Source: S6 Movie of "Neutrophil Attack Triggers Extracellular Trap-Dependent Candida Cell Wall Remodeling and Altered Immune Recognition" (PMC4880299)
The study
The authors put mouse neutrophils together with hyphae of the fungus Candida albicans and examine how the two interact, with attention to the fungal cell wall and to the ways neutrophils can attack.

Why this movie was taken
It is a live view of neutrophils and hyphae sharing an imaging dish, with a DNA dye present. The fungus is WT-FarRed670 (wild-type SC5314 background expressing a far-red protein; that channel is not shown). Blue is Calcofluor White, which stains chitin in the fungal cell wall. Green is Sytox Green, a DNA dye that cannot cross intact membranes, so it reports DNA outside cells or in cells with leaky membranes. Neutrophils have no marker of their own here. Single panel, blue and green channels only; S5 Movie is described in the same way but also includes DIC. One frame every 10 min, 2x2 binning; 17 frames in the file. No clock or scale bar is visible in the first and last frames, and the time from mixing to the first frame is not stated. The general methods give mouse bone marrow neutrophils and imaging at 37°C.

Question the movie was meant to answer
How do the Sytox Green and Calcofluor White signals behave over time, and where, when neutrophils are with hyphae?

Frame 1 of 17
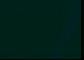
The system is a fungal filament facing a phagocyte that cannot swallow it. A *Candida albicans* hypha is a chain of cells in a layered wall: mannoproteins outside, β-glucan beneath, and a thin chitin scaffold close to the membrane. Mouse neutrophils meeting a target this long generally spread along it and attack from outside with oxidants and granule proteins. They can also release neutrophil extracellular traps (NETs), chromatin carrying antimicrobial proteins. Fungi under wall stress, in turn, often deposit extra chitin through stress-signalling pathways. The experiment asks whether DNA release and chitin change together in time and place. Sytox Green reports exposed DNA but cannot by itself separate a NET from a leaky dead cell, and Calcofluor White reports accessible chitin, so a rise could mean synthesis or unmasking.

At the start, the hypha appears undisturbed: one filament crosses the field with weak, fairly even Calcofluor White along its length, as expected when chitin is scarce or buried. Sytox Green shows only diffuse background once brightened, with no nucleus-sized spot or strand, so no DNA is detectably exposed, and the hypha's own nuclei remain sealed off from the dye. Intact neutrophils would be invisible here, so they may already be in contact with the hypha.

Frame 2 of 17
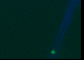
DNA has become accessible to Sytox Green at one site on the hypha, probably where a neutrophil is attacking: within ten minutes a compact spot appears, with no strands or cloud around it. The DIC view of the same field (S5 Movie) shows a granular cell, by its look a neutrophil, now spread against the hypha at this level, and it does not itself take up the dye. The spot is about half the hypha's width. If this hypha has the usual diameter of 2–3 µm, the spot is only 1–1.5 µm across, too small for a whole neutrophil nucleus. It could be a small piece of neutrophil chromatin stuck to the wall or a fungal nucleus in a newly leaky compartment. It lies only slightly off the hypha's midline, so its position does not decide between them, and nothing yet shows a spread NET.

The hypha's Calcofluor White is also stronger and now resolves into two side walls, as expected for chitin confined to the wall. Because the gain runs along much of the filament rather than centring on the spot, sharper focus or continued dye binding explains it at least as well as a chitin response, which would normally take longer.

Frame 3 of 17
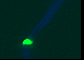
The neutrophil attack is concentrated at one point on the hypha, where much more DNA has become accessible. Within ten minutes the Sytox Green signal grows from a small spot to a saturated mass slightly wider than the filament. That weakens the idea of a single fungal nucleus, since a mouse cell holds nearly 200 times as much DNA as a *C. albicans* nucleus. A neutrophil losing membrane integrity or releasing chromatin fits better. The DIC view (S5 Movie) shows the granular cell body just below the mass, on the inner side of the bend, and the part of it in view still excludes the dye. The DNA may come from this cell's contact side or from another that has already died. The mass remains compact, with only a faint halo, so a dying cell and an early NET both remain possible.

The filament has also moved by three to four of its widths and now bends by about 45° at the DNA site. Drift could move it but could not bend it, so the neutrophil lodged there may be pulling on the hypha, although growth or tilt could contribute.

The movement brings more of the hypha below the DNA into view, and a blurred Calcofluor White spot about one and a half widths away already stains twice as strongly as the nearby wall. Its earlier state was outside the field, so nothing shows that it followed the DNA exposure.

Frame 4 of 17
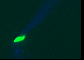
The exposed DNA is now being reshaped more than added to. After its sharp growth in the last interval, the Sytox Green mass covers about the same area but has changed from a dome into an oblique, elongated body lying across the bend, although saturation could hide a further rise in dye. Its edges stay compact, with no strands or spreading cloud. Soft neutrophil chromatin deformed by the cell beneath it would fit: the DIC view (S5 Movie) shows that cell's vesicles rearranging between the two frames, while its body still excludes the dye. A dying cell collapsing, or the mass simply turning with the hypha, is also possible. A spread NET is still not visible.

The DNA appears fixed to the hypha, because mass and filament shift together by nearly the same distance and the bend persists. Such near-uniform movement is no fresh evidence of local pulling; drift or the whole hypha being dragged would look the same.

The chitin-rich spot below the DNA moves with the hypha and is slightly clearer, while Calcofluor White stays weak in the side walls on both sides of the mass. That fits a fixed wall structure coming into better focus, and no new chitin-rich site appears.

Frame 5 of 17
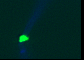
The hypha is being moved as a flexible filament, probably by the neutrophil lodged against it. The stretch above the DNA mass swings one way while the mass and the stretch below move the other, and the bend between them opens from about 54° to 38°. Stage drift alone cannot do this; partial rotation or growth could contribute. In the DIC view (S5 Movie) the cell still sits inside the bend as it opens.

The exposed DNA stays attached and shortens from an oblique body into a rounder lobed clump of similar area. Such back-and-forth reshaping suggests soft chromatin being pulled or a dead cell turning, and the clump still sends out no strands.

The chitin-rich site about one to two hyphal widths below the DNA becomes clearer. It could be a septum, which is normally rich in chitin, or a local wall response. Its peak Calcofluor White rises by about a quarter as the blur around it tightens, which better focus could explain, so only a sustained rise would favour a response.

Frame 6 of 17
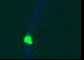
The chitin-rich site now looks most like a septum, the cross-wall between hyphal cells. Its Calcofluor White signal sharpens from a blurred spot into a short, slightly oblique bar spanning most of the filament's width, and it moves with the hypha, with hardly any gain in brightness. This weakens my suggestion of a local wall response: chitin synthases build septa as well as growing tips (PMC4557417), and sharper focus explains the change. The side walls near the DNA remain weakly stained.

The DNA clump is still soft or turning. Its protruding lobe now points down and outward, while a faint Sytox Green cap extends a short way along the hypha above it. The cap could be thin chromatin spreading over the wall, out-of-focus DNA or, less directly supported, staining inside a leaky fungal cell. It is too small and diffuse to call a NET.

The hypha straightens further, from a bend of about 38° to 28°, as the DNA and septum swing sideways while the stretch above hardly moves. Local force near the DNA therefore remains more likely than drift, and the DIC view (S5 Movie) shows the neutrophil's outer edge now sloping away from the hypha just below the DNA.

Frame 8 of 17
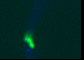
The exposed DNA is now loosening and spreading along the hypha, the first change that looks like decondensing chromatin rather than a clump turning. Over twenty minutes the Sytox Green clump first extends its lower lobe along one flank, then thins into an oblique, two-lobed band that nearly reaches the septum, about half again as long as before. Its faint cap becomes frayed streaks continuous with the band, which favours chromatin drawn over the wall above staining inside a leaky fungal cell.

In the DIC view (S5 Movie) the neutrophil's body withdraws down the hypha over the same twenty minutes, and the lower lobe lies where the cell's edge still meets the wall. A retreating cell dragging chromatin behind it would explain the direction of spread, although contact is not proof of pulling. A small, wall-bound NET and a ruptured nucleus being drawn out both fit.

The body is also less saturated, as expected if similar DNA covers more length. The upper hypha is blurring, so defocus may exaggerate the fraying, but it would not explain the lengthening lower lobe.

The septum stains slightly more strongly, while side-wall Calcofluor White stays weak, so a chitin response is still not established.

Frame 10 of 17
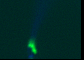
A second site of nucleic acid exposure has opened, this time apparently inside the hypha. By 90 minutes faint Sytox Green lies between the side walls just beyond the septum, broadening away from it, where the same stretch was dark ten minutes earlier. It is separate from the main mass and stops at the cross-wall, so a newly leaky fungal compartment fits; thin chromatin over the wall could look similar, and only its edge is in view.

The main DNA has meanwhile stopped spreading. Its lower lobe first pulls slightly further toward the septum, narrowing the neck behind it, but ten minutes later the neck is thicker and the lobe is no nearer the septum than at the start. The upper streaks soften into a smooth cap, so my reading of frame 8 as progressive decondensation now looks too strong. At about two and a half hyphal widths, roughly 5–7 µm if the hypha is typical, the mass is no bigger than a neutrophil nucleus could stretch, so a dead cell's nucleus on the wall fits as well as a small, arrested NET.

The lower lobe overhangs the hypha's side, which supports DNA outside the fungus. DNA, septum and upper hypha shift together mostly in the last ten minutes, so the attachment holds. Side-wall Calcofluor White stays weak, and the septum's blurring looks like defocus rather than chitin loss.

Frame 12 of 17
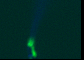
The exposed DNA is stretching again, so frame 10 caught a pause rather than the end of spreading. The neck first narrows with little gain in length. Over the next ten minutes the lower lobe slides down the hypha's flank until it lies beside the septum, while the upper body shifts slightly the other way, leaving a thin but unbroken bridge between them. Because the septum barely moves, this is real extension, by about a quarter over the twenty minutes, rather than drift.

Such a drawn-out bridge suggests loosened, cohesive chromatin, anchored above and pulled below. The DIC view (S5 Movie) shows the neutrophil's edge slipping out of the field beyond the lobe over the same period, so that cell is a plausible puller. A nucleus passively draped on the wall is less likely, but a ruptured nucleus being pulled apart still fits as well as a small NET. The brightest parts dim while the total Sytox Green signal stays nearly constant, as expected if the same DNA is drawn thinner and with little sign of loss or bleaching.

The faint Sytox Green between the side walls beyond the septum persists, which fits a lasting leak in that fungal cell better than a passing fragment. Calcofluor White stays weak in the side walls and no stronger at the septum, so DNA contact still brings no detectable chitin response.

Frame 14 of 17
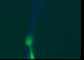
The chromatin keeps lengthening along the hypha. The upper body and the septum shift together, so the DNA stays anchored there. The lower lobe moves the opposite way and passes the septum by more than half a hyphal width, until it leaves the field, so the visible length is a minimum. A live neutrophil pulling from outside the view would explain this, though unfolding chromatin settling along the wall could too.

The visible mass is now at least three hyphal widths long, roughly 6–10 µm if the hypha is typical. Length alone does not settle what it is, because neutrophil nuclei deform readily (PMC6288403). The continuing extension into a thin, unbroken strand favours loosened chromatin, but a small NET and a torn nucleus still look alike.

The body frays and dims, then partly regains its outline, so much of that is defocus; its lasting dimness could be thinning or bleaching. The septum's Calcofluor White strengthens as it sharpens, while side walls stay weak, so a chitin response remains unproven.

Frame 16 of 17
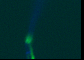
The loosened chromatin is still being drawn out. Its bright lower lobe slides almost entirely out of view, mostly in the first ten minutes, and leaves a longer, thinner, unbroken strand. The upper body pulls slightly back from the septum and becomes more compact, then both shift together, so the anchorage to the hypha holds. Below the septum the strand angles away from the hypha's wall. In the DIC view (S5 Movie) this is not open medium: the strand lies against an unstained band running beside the hypha, possibly spread neutrophil or a neighbouring filament. Tension from a neutrophil outside the field and chromatin laid along that band both fit. A small NET and a torn nucleus remain indistinguishable.

The faint Sytox Green between the side walls beyond the septum can be told apart again now that the strand has thinned and moved aside. That weakens glare from the strand as its source and fits a leaky fungal compartment, though thin chromatin over the wall is still possible.

The septum's Calcofluor White hardly changes and the side walls stay dim, so about two hours of DNA contact has brought no detectable sustained chitin rise on this visible stretch.

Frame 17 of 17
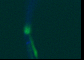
The whole hypha is displaced by about one and a half widths with its chromatin attached, bringing more of the strand into view. The DNA body and septum shift almost together, so drift or dragging would explain most of the motion. The strand is now seen to swell again into a lobe before tapering near the field edge. At a visible length of five to six hyphal widths, probably 10–16 µm, it still suggests loosened chromatin. The DIC view (S5 Movie) shows the strand following the unstained band beside the hypha, with a fine edge near its far end but no clear cell holding it. A small NET and a torn nucleus remain possible.

The fungal cell beyond the septum is probably leaky. Faint Sytox Green extends further between its side walls now that more of it is in view, stops at the septum and is separated from the strand by a dark gap, which favours internal nucleic acid over glare. Single dye-positive compartments in the middle of a hypha are known in stressed *C. albicans* (PMC4557417), but the signal here is too faint to prove death.

The septum is crisp but no brighter and the side walls remain dim, so the movie ends with lasting DNA exposure and no detectable local chitin response in this field.

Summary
A *Candida albicans* hypha is too long for a neutrophil to swallow, so neutrophils attack it from outside and may release chromatin onto its wall. Here the hypha starts with weak Calcofluor White and no discrete exposed DNA (frame 1, 0 min). By 10 min a small Sytox Green spot lies on it, and by 20 min a saturated compact mass, probably neutrophil chromatin. The DIC view of the same field (S5 Movie) shows a granular, dye-excluding cell, by its look a neutrophil, against the hypha there from 10 min. The hypha bends by 45–55° at the DNA at 20–30 min; about half that bend remains from 50 min, and less later. The chromatin lengthens along the wall by 70 min as the cell withdraws, pauses around 90 min and stretches into two lobes joined by a bridge by 110 min. By 130–160 min it is a long, dimmer strand, fixed to the hypha at one end. From 90 min fainter Sytox Green also lies inside the hypha beyond a chitin-rich bar, probably a septum. Side walls stay dim. The authors title S5 Movie as rapid extracellular trap deployment; these images alone do not separate a small NET from a torn nucleus.

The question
The movie answers this partly. Sytox Green behaviour is clear: DNA becomes exposed at one site on the hypha (frames 2–3), persists for about 150 min and lengthens along the wall and then beside it (frames 7–17), and a second, weaker site opens beyond the septum (frame 10 on). The Calcofluor White answer is weaker. A bright site near the DNA is already there when that stretch first enters view (frame 3), so its order relative to DNA exposure is unknown. It sharpens into a bar, peaks at about 70 min and later falls back, which with its cross-wall shape favours a septum changing focus. The side walls show no sustained rise. In S9 Movie, by contrast, a broad chitin patch appears along a hypha's side within about 30 min at a site of neutrophil contact, so such a response can be seen under similar imaging. One hypha without a neutrophil-free control cannot establish cause or rule out a response elsewhere.

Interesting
1. The chromatin stays anchored at one end while it is drawn into a strand (frames 6–17), in the direction the neutrophil withdraws in DIC. The cell may be dragging it. Extension is clear; the puller is a guess, and the strand also follows an unstained band beside the hypha. Labelled neutrophils would reveal it. Citrullinated histone and elastase staining would help separate a NET from a torn nucleus, or from the compact NET-like structures that the hyphal toxin candidalysin induces (PMC10626426).

2. Faint Sytox Green lies inside the hypha beyond the septum from frame 10 onward, having been absent ten minutes earlier. One fungal compartment may be leaking while the septum limits spread. Confidence is moderate, since thin overlying chromatin could look similar. The unshown far-red channel could test whether that compartment loses its protein, and confocal sections could place the DNA.

3. The hypha bends at the DNA site, then partly straightens (frames 3–6) while a neutrophil sits inside the bend. The cell may be applying force there. The shape change is fairly sure, its cause is not: growth or tilt could contribute. Comparing hyphae alone, with neutrophils, and with neutrophils pretreated with an actin inhibitor would test this.

